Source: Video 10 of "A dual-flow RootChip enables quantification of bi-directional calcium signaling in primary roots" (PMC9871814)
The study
The authors grow Arabidopsis thaliana primary roots in a PDMS chip whose inlets at both ends of the observation chamber let solution be delivered from the shoot side (inlets A and B) or the root-tip side (C and D). They image cytosolic calcium while roots receive salt (100 mM NaCl), 20% polyethylene glycol or control medium.

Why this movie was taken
It is a control recording. A 9-day-old root expressing the calcium sensor G-CaMP3 (green, brighter when cytosolic calcium rises) receives only control medium (½ MS with 0.31 mM MES) through inlets C and D. The caption says this is at the differentiation zone, but the text says C and D feed from the tip, so the site of first contact is unsure. Single-panel widefield epifluorescence, 5x lens, flow 20 µL/min. The printed clock runs from 0 to about 2 min 59 s; 95 frames, about 1.9 s apart. The printed scale bar is 200 µm (the caption says 290 µm).

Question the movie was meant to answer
Does the calcium signal in the root change during delivery of control medium, and if so, when and where?

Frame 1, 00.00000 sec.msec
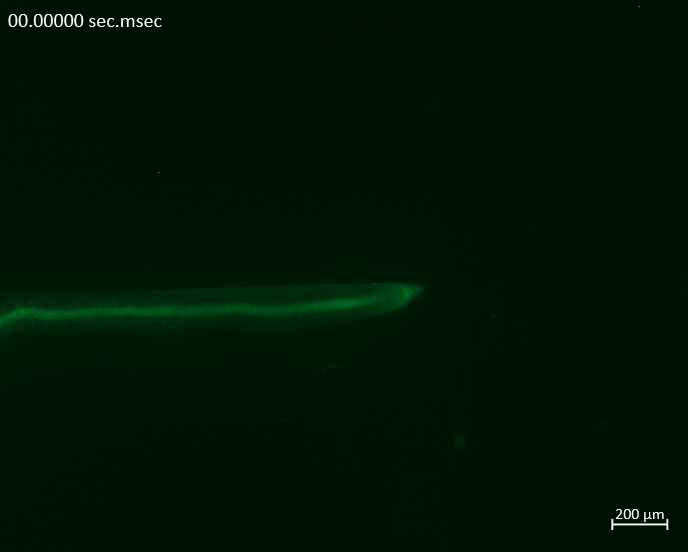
The Arabidopsis primary root ends in a tapered cap that shields the meristem. Behind it, cells elongate and then differentiate around a central stele that carries the vascular tissue. About 1.5 mm of root is visible. Root hairs, the faint straight strands leaning toward the tip, leave one flank from about half a millimetre behind the tip. Hairs mark the differentiation zone, so most of the visible root has already reached it and the elongation zone is short.

In plant cells generally, pumps hold cytosolic calcium near 100 nM, against far higher levels in the wall space and vacuole. When touch, osmotic change or salt opens channels, calcium enters within seconds and can spread from cell to cell. G-CaMP3 reports this because calcium-bound calmodulin in the sensor brightens its GFP. Control medium adds no salt or PEG, so this run asks whether delivery itself, through shear, pressure or a small change in solution, is enough to trigger a signal.

At time zero the root looks to be at its baseline, with no local flare, though one frame cannot exclude a change already under way. The stele gives the strongest signal, with a second bright band where the cap meets the root body; epidermis and cortex are dim. This pattern need not mean higher calcium in the stele: sensor expression, dense cytoplasm in narrow cells and overlapping tissue in widefield could all produce it.

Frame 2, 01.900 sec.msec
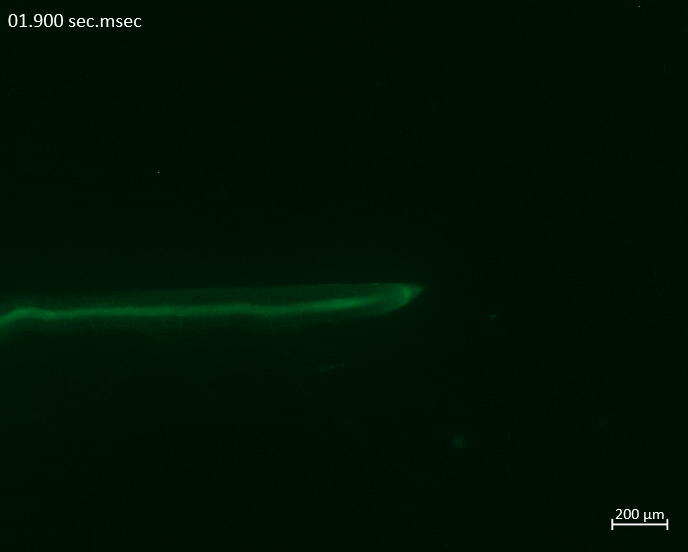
The root holds its resting calcium level over these first two seconds: G-CaMP3 signal in the stele, at the cap boundary and in the dim epidermis and cortex keeps its pattern, with no flare at the tip or along the flank. The whole root dims by about 3%, but the medium around it dims in the same step, so the light source settling is a better explanation than calcium falling everywhere at once. The root also keeps its position and shape, so nothing suggests that flow is bending or pushing it enough to stretch its cells.

Two seconds is a meaningful but weak test. In Arabidopsis roots generally, touch can raise cytosolic calcium within seconds, so a strong mechanical jolt at time zero might already have begun to show. The quiet could mean that pumps are balancing a small leak of calcium and no channels have opened, or simply that the medium has not yet reached the root, since its arrival cannot be seen here. A rise confined to a few cells could also be lost in the widefield blur.

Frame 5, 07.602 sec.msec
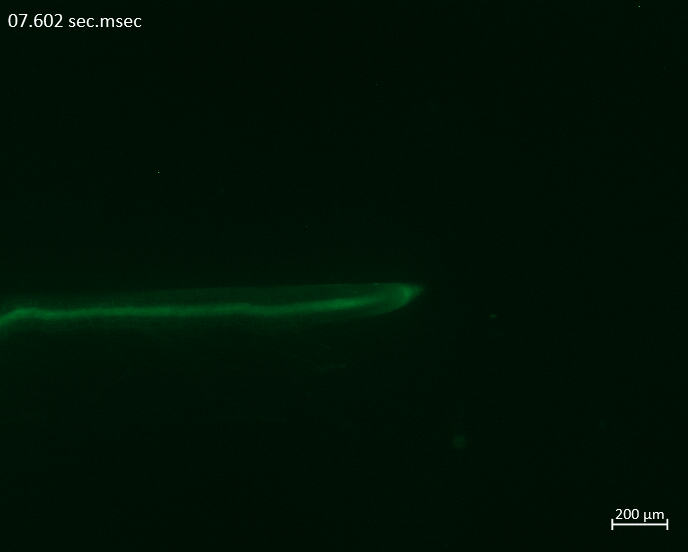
The root still shows no calcium rise almost eight seconds into the recording. G-CaMP3 signal in the stele keeps the same course and relative strength, the band at the cap boundary does not flare, and no front moves along the epidermis or cortex in either direction. If anything the whole root is very slightly dimmer, but faint material outside it seems to fade too, so bleaching or lamp drift is likelier than a fall in cytosolic calcium.

This strengthens the case against a fast touch-like response to any jolt at the start of recording, since in Arabidopsis roots generally such a rise develops within seconds and would probably overlap this window. The tip and the stele also hold their position, so the tissue is not being visibly bent. The medium's arrival remains unseen, so a response to the solution itself could still come later.

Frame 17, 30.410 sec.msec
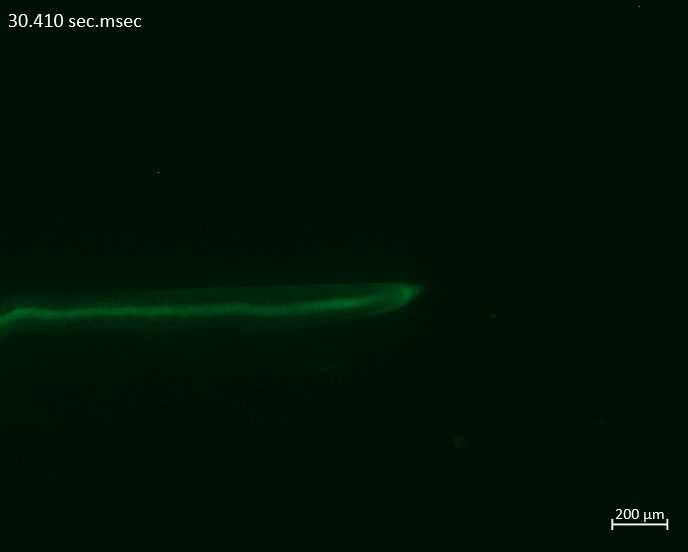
The root still shows no calcium transient through the first half minute. G-CaMP3 signal keeps the same pattern in the stele and cap boundary, and no rise travels along the flanks in either direction. The early dimming has nearly levelled off, affects stele and outer tissue alike and has no moving edge, so bleaching or the lamp settling explains it better than calcium being pumped out. The root hairs keep their course beside the differentiation zone, so flow is not visibly sweeping them.

In Arabidopsis roots generally, local salt starts a calcium wave of about 400 µm/s through cortex and endodermis. In the study's own salt and PEG recordings through inlets C and D the response is slower: cells at the tip begin to brighten about 10 to 25 s into the recording and more mature cells follow over tens of seconds. If pumping was timed the same way here, the medium has probably reached the tip by now, and its shear and composition open too few calcium channels there to show.

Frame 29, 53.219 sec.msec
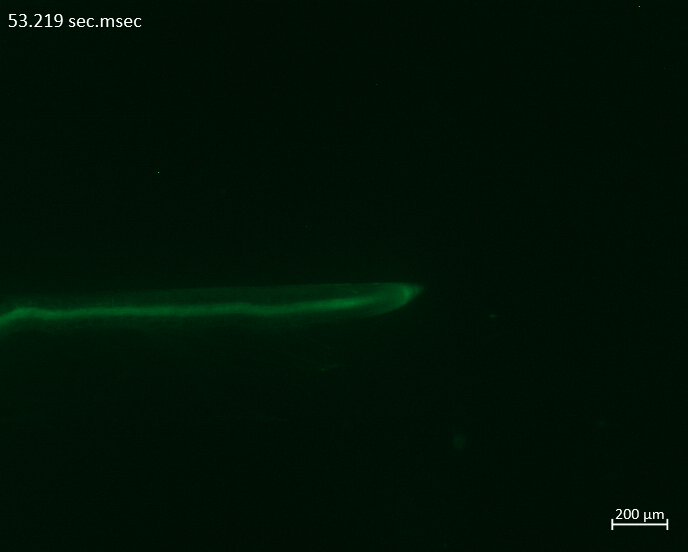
The root keeps its calcium at rest through almost a minute. G-CaMP3 signal in the stele, meristem and cap boundary keeps the same pattern, and the dim epidermis and cortex show no rise or travelling front. Any remaining differences are no larger than the flicker between neighbouring frames, and the earlier slow dimming hardly continues.

In Arabidopsis roots generally, touch and osmotic calcium transients last from several seconds to tens of seconds, so a strong one would probably not have slipped past. If pumping began at time zero, about 18 µL would have been delivered by now. The medium cannot be seen here, but the tip was already responding by this time in the study's salt and PEG runs through the same inlets, so contact is likely though unproven. If so, calcium pumps are probably keeping pace with whatever small influx the flow causes. The root tip also stays in place, as expected: typical growth over this time would be only a few micrometres.

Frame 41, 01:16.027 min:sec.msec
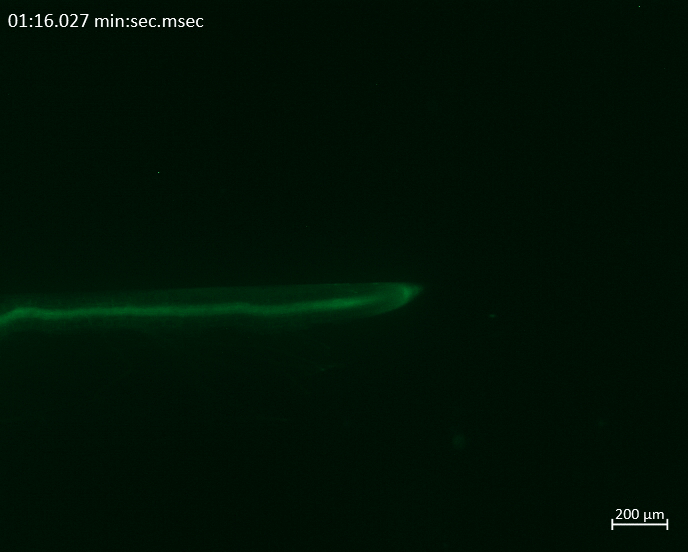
The root as a whole stays at its resting calcium level up to 76 seconds. G-CaMP3 signal keeps the same distribution in the stele, meristem and cap boundary, and no rise spreads from either end. One exception may be starting: about half a millimetre behind the tip, where the tipmost root hairs arise, a few outer cells have gained about 6%.

The hairs themselves are less quiet. One hair's tip brightened at about 29 s and again at about 56 s. Growing root hairs keep a tip-focused calcium gradient that oscillates two to four times a minute (PMC9359386), so this hair is probably still growing. A neighbouring hair's tip has faded by about a fifth, through lower calcium there or a slight loss of focus.

The sensor limits how far the quiet elsewhere can be read. G-CaMP3 binds calcium half-maximally at several hundred nanomolar, well above typical resting levels, so a small rise in a few cells adds little light. A large, coordinated opening of calcium channels is what these frames argue against.

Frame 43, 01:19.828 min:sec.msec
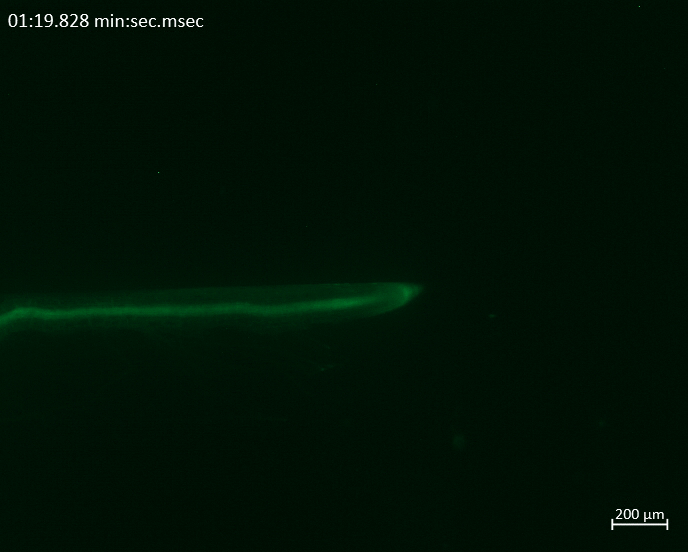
The root shows no spreading calcium response over these four seconds. G-CaMP3 signal keeps the same pattern in the stele, meristem and cap boundary, and no front starts at the tip or enters from the shootward end. The few outer cells near the first root hairs stay slightly brighter than at the start, by under a tenth, without recruiting neighbours. The single hair tip that has been fluctuating brightens once more at about 80 s, in keeping with the calcium rhythm of a growing hair.

This interval is about as long as the fastest salt wave known from other work would take to cross the visible root, and sampling every two seconds should have caught a strong one partway. The lack of a front fits calcium channels staying mostly closed in most cells, with pumps probably matching any small leak. The medium itself remains invisible, so what first contact does to these cells is inferred rather than seen.

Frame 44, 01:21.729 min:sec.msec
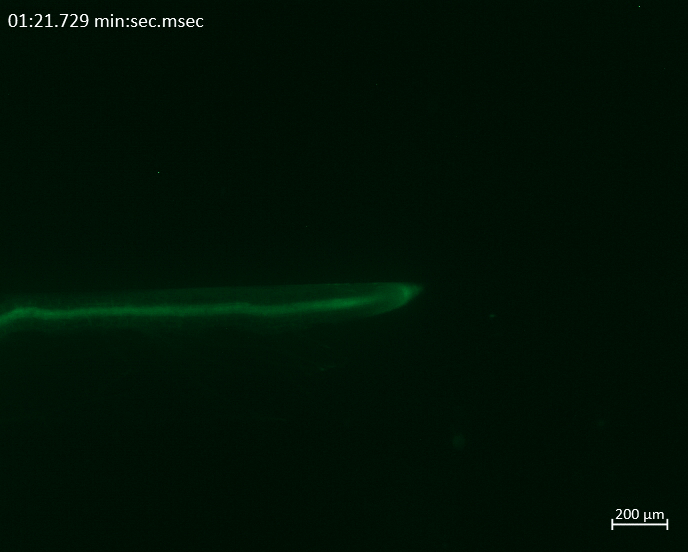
The root did not visibly change over these two seconds, and most of its cells appear to stay at resting calcium. G-CaMP3 signal keeps the same strength and pattern in the stele, meristem and cap boundary, and no front crosses the epidermis or cortex. A salt-type wave, at the speed known from other Arabidopsis roots, would have advanced about 750 µm, roughly half the visible root. Calcium channels therefore probably remain mostly closed, or open too little for pumps to be overwhelmed.

The outer cells near the first root hairs remain only slightly above their starting signal, too small a gain to judge in one step. The hairs, which are single epidermal cells reaching into the medium, keep their positions, so flow is not visibly bending them.

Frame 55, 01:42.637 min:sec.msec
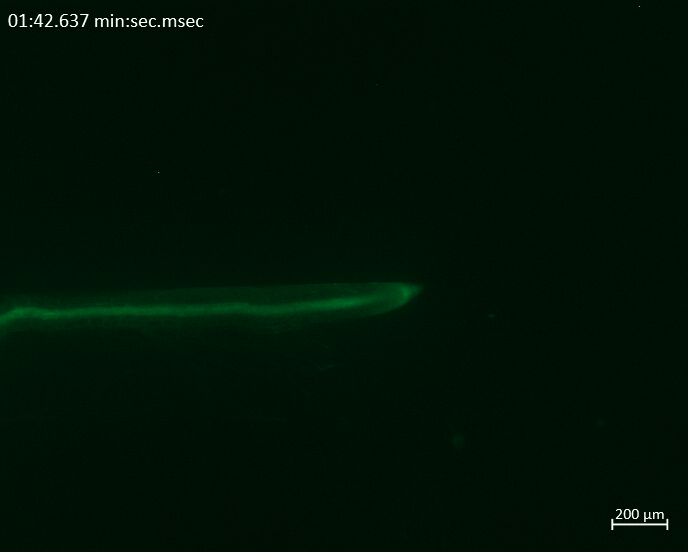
A small group of outer cells has brightened over these 21 seconds while the rest of the root stays at rest. The cells lie about half a millimetre behind the tip on the hair-bearing flank, where the tipmost hairs arise. Their G-CaMP3 signal climbs from about 9% to about 27% above its start, and the same flank further shootward does not change. A second, weaker rise, under a tenth, starts near the shootward end on the opposite flank.

The likeliest reading is a modest, slow rise of cytosolic calcium in a few epidermal or cortical cells. A drop of half-strength MS medium alone can raise calcium in Arabidopsis roots, late and mainly in surface cells (PMC7503278), through touch or a slight osmotic change, so the control medium could be doing this. Cell outlines there also sharpen, so a small tilt bringing them into focus may contribute. Stele, meristem and cap boundary keep their pattern and no front leaves the site: calcium-ATPases and proton-driven exchangers are probably confining the rise.

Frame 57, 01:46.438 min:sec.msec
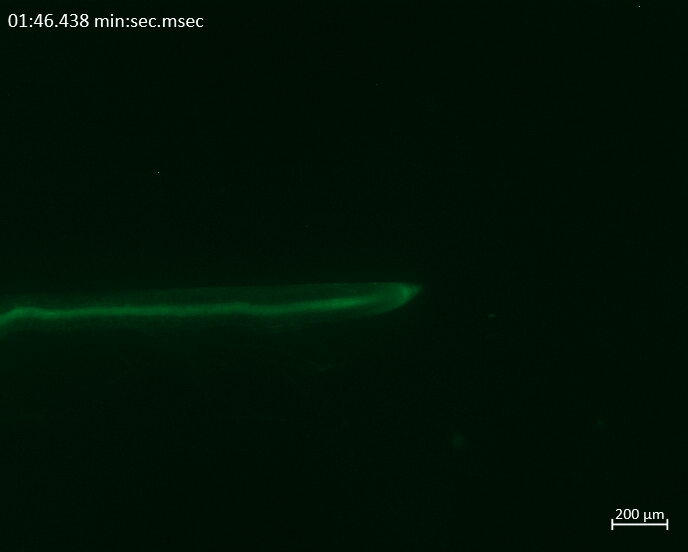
The outer cells near the first root hairs keep brightening, now about 30% above their start, while G-CaMP3 signal in the stele, meristem and cap boundary keeps its pattern. The gain persists from frame to frame and stays in one place, so it is not flicker, and no front leaves it. It fits a few cells in which calcium influx is outpacing removal; a slow change of focus at that flank remains possible.

The steadiness elsewhere also bears on pH. GFP-based sensors such as G-CaMP3 generally dim when the cytosol acidifies, so the lightly buffered medium has probably not caused a large pH shift in most cells, unless opposite calcium and pH effects cancelled out, which is unlikely across several tissues at once.

One limit remains: this recording has not shown how this root answers a strong stimulus. In the study's salt and PEG recordings G-CaMP3 at the tip rises by 60 to 90%, so the sensor reports such events well in sibling roots.

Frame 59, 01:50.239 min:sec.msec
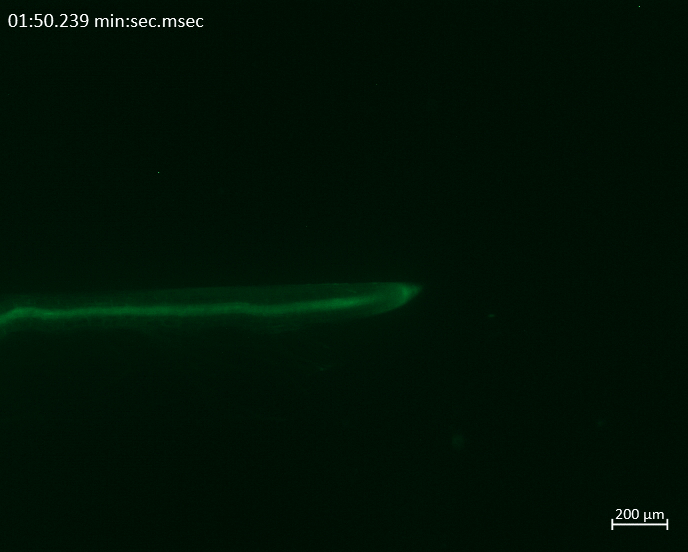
The rise in the outer cells near the first root hairs slows as it nears a third above their starting signal, and the rest of the root stays at rest. G-CaMP3 signal in the stele, meristem and cap boundary keeps its pattern, and no front crosses the epidermis or cortex. The weaker bright spot near the shootward end, on the other flank, has also gained, to a little over a tenth. The two sites lie almost a millimetre apart with unchanged tissue between, so they look like separate local events rather than one travelling signal.

In other Arabidopsis roots, the salt wave depends on the vacuolar channel TPC1, and reactive oxygen from NADPH oxidase helps relay it between cells (PMC10441842). The absence of any front suggests that this relay has probably not been engaged: the local influx here is too small, or too slow, to recruit neighbours.

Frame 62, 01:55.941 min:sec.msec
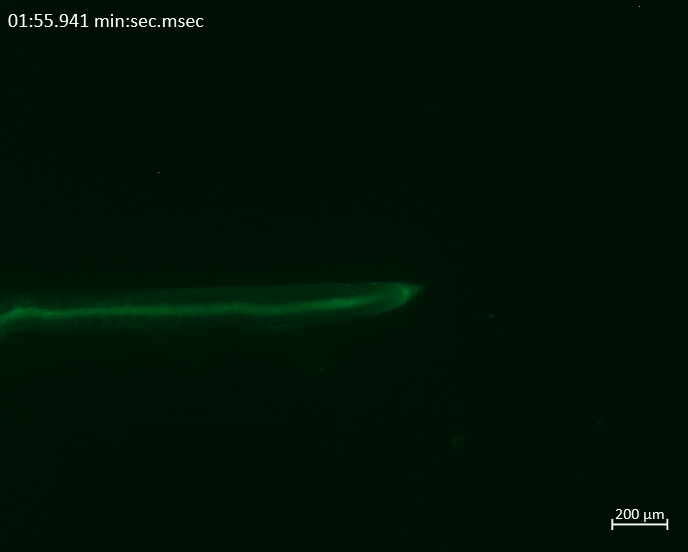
The outer cells near the first root hairs reach their strongest G-CaMP3 signal so far, about a third above their start. A further small spot begins to brighten about 1.3 mm behind the tip, in outer tissue of the opposite flank. The stele, meristem and cap boundary keep their pattern, and no front links the sites, so small clusters of cells seem to be raising calcium independently. A focus shift of the whole root is a weaker explanation for sites that start at different times, although it could still sharpen some outlines.

The root also keeps its width and outline, so its cells show no obvious loss of turgor, although a shrinkage of a few micrometres would be hard to see here. In Arabidopsis generally, hyperosmotic stress opens calcium channels such as OSCA1, while stretch can act through others such as MCA1. Control medium without added salt or PEG should give these channels little to respond to, but gentle flow might still open a few in exposed cells.

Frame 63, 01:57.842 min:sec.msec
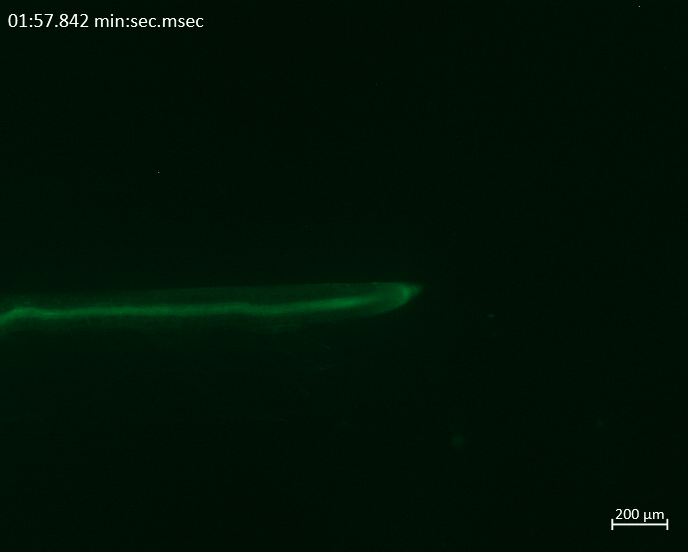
The outer cells near the first root hairs sit at a plateau over these two seconds, still about a third above their starting signal, as if influx and removal have come into balance at a higher level. The spot about 1.3 mm behind the tip goes on brightening slightly. Elsewhere G-CaMP3 signal keeps its pattern in the stele, meristem and cap boundary, and no front enters the epidermis or cortex from either end.

G-CaMP3 itself responds within about a second, so the sensor is not what makes this rise slow: it took about 45 s to build. In the same chip, salt and PEG raise the tip signal at least as quickly and about twice as far, so these few cells are responding weakly, if calcium is indeed the cause.

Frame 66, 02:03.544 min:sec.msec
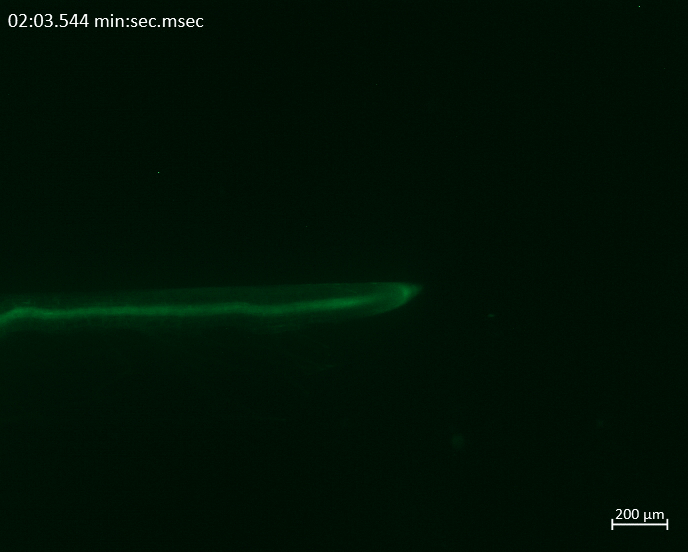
The outer cells near the first root hairs begin to dim, to about 31% above their starting signal, so calcium removal there is probably starting to outpace influx. Their tipward neighbours on the same flank are still brightening, to about 15%, and so is the spot about 1.3 mm behind the tip. The timing therefore differs between small groups of cells. The stele, meristem and cap boundary keep their pattern, and no front crosses the root.

The cap is a useful place to look: if inlets C and D do feed from the tip, its outer cells should meet the delivered medium first, and in Arabidopsis roots generally cap cells are touch-sensitive. Neither the cap nor the meristem behind it flares, and the tip is not pushed aside. Any shear there is therefore probably too weak to open many mechanosensitive calcium channels, although a response in a few cap cells could be lost in the blur.

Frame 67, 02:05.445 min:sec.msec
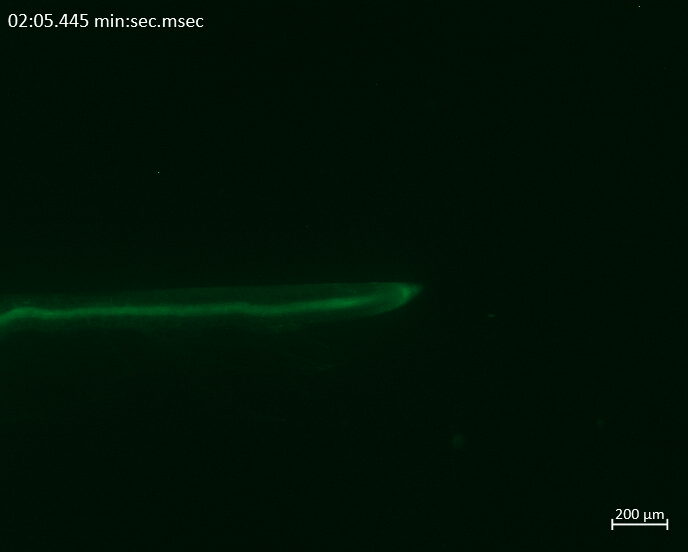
The outer cells near the first root hairs dim a little further over these two seconds, while the spot about 1.3 mm behind the tip, on the opposite flank, keeps brightening toward 20% above its start. Neither change has a leading edge that reaches the tip or the other site. The stele, meristem and cap boundary keep their G-CaMP3 pattern.

The outer tissues are worth checking because they meet the medium directly, whereas the stele lies beneath several cell layers. A response to the solution should therefore generally begin outside and move inward. The brightening sites are indeed in epidermis or cortex, which fits a weak response to the medium or its flow, but no inward spread is clear. Spontaneous fluctuations in those cells would look the same.

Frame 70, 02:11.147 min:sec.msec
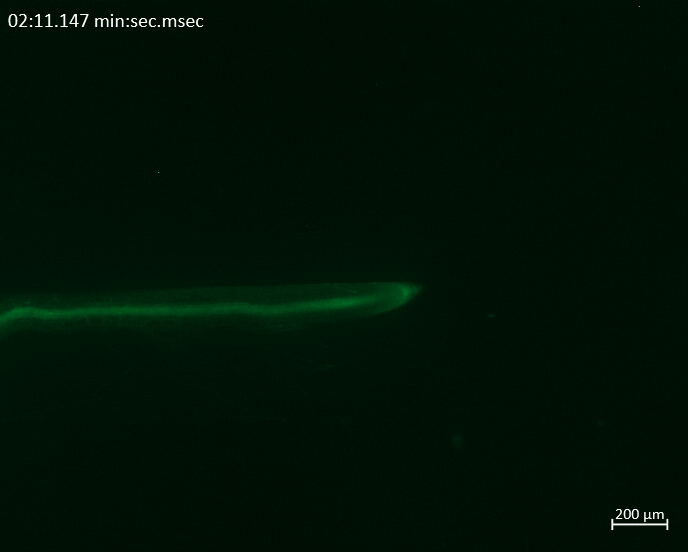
The outer cells near the first root hairs continue to dim, to about 24% above their starting signal, while the spot about 1.3 mm behind the tip reaches about 23%. One site falling as another rises argues against the lamp or a simple focus shift of the whole root, and suggests brief, local calcium rises that pumps bring down again. Between the sites the epidermis and cortex stay dim, and no front moves along the root. The stele, meristem and cap boundary keep their G-CaMP3 pattern.

Calcium is plentiful outside the cells. Standard ½ MS contains about 1.5 mM calcium, roughly ten thousand times the typical cytosolic level, and the negative membrane voltage of root cells adds to the inward pull. Even a few channels opening could therefore lift calcium in a single cell. More probably than not, most channels in the root stay closed and pumps remove what leaks through.

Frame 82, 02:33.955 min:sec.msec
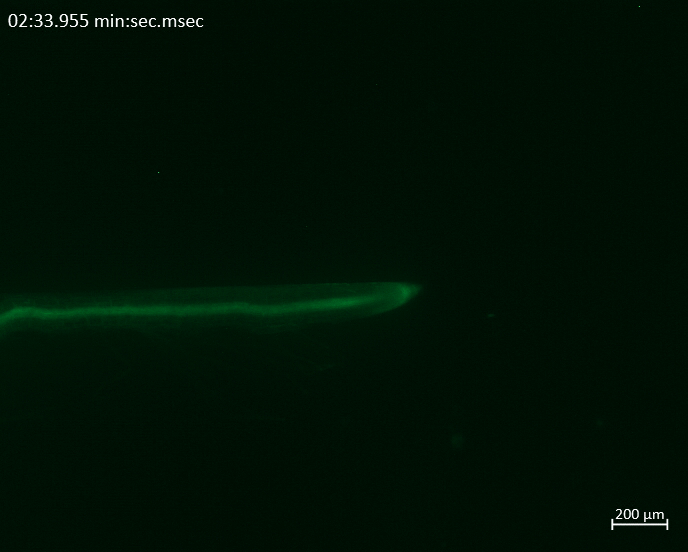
The local rises subside over these 23 seconds. The spot about 1.3 mm behind the tip peaks at about 2 min 15 s, 23% above its start, and loses more than half of that gain, as a transient calcium rise would when pumps catch up. The outer cells near the first root hairs fall to about 16% above their start and level off there. The site nearest the shootward end stays about a tenth up. The stele, meristem and cap boundary keep their G-CaMP3 pattern, and no front crosses the root.

The longer interval also argues against a slow, general climb. Calcium pumps depend on ATP, directly or through the proton gradient, and if confinement in the chip were starving the cells of oxygen, calcium might creep up everywhere. It does not, and the tip has probably advanced by about 1.5 µm relative to the mature root since the start, so the elongation zone seems to be growing, if slowly.

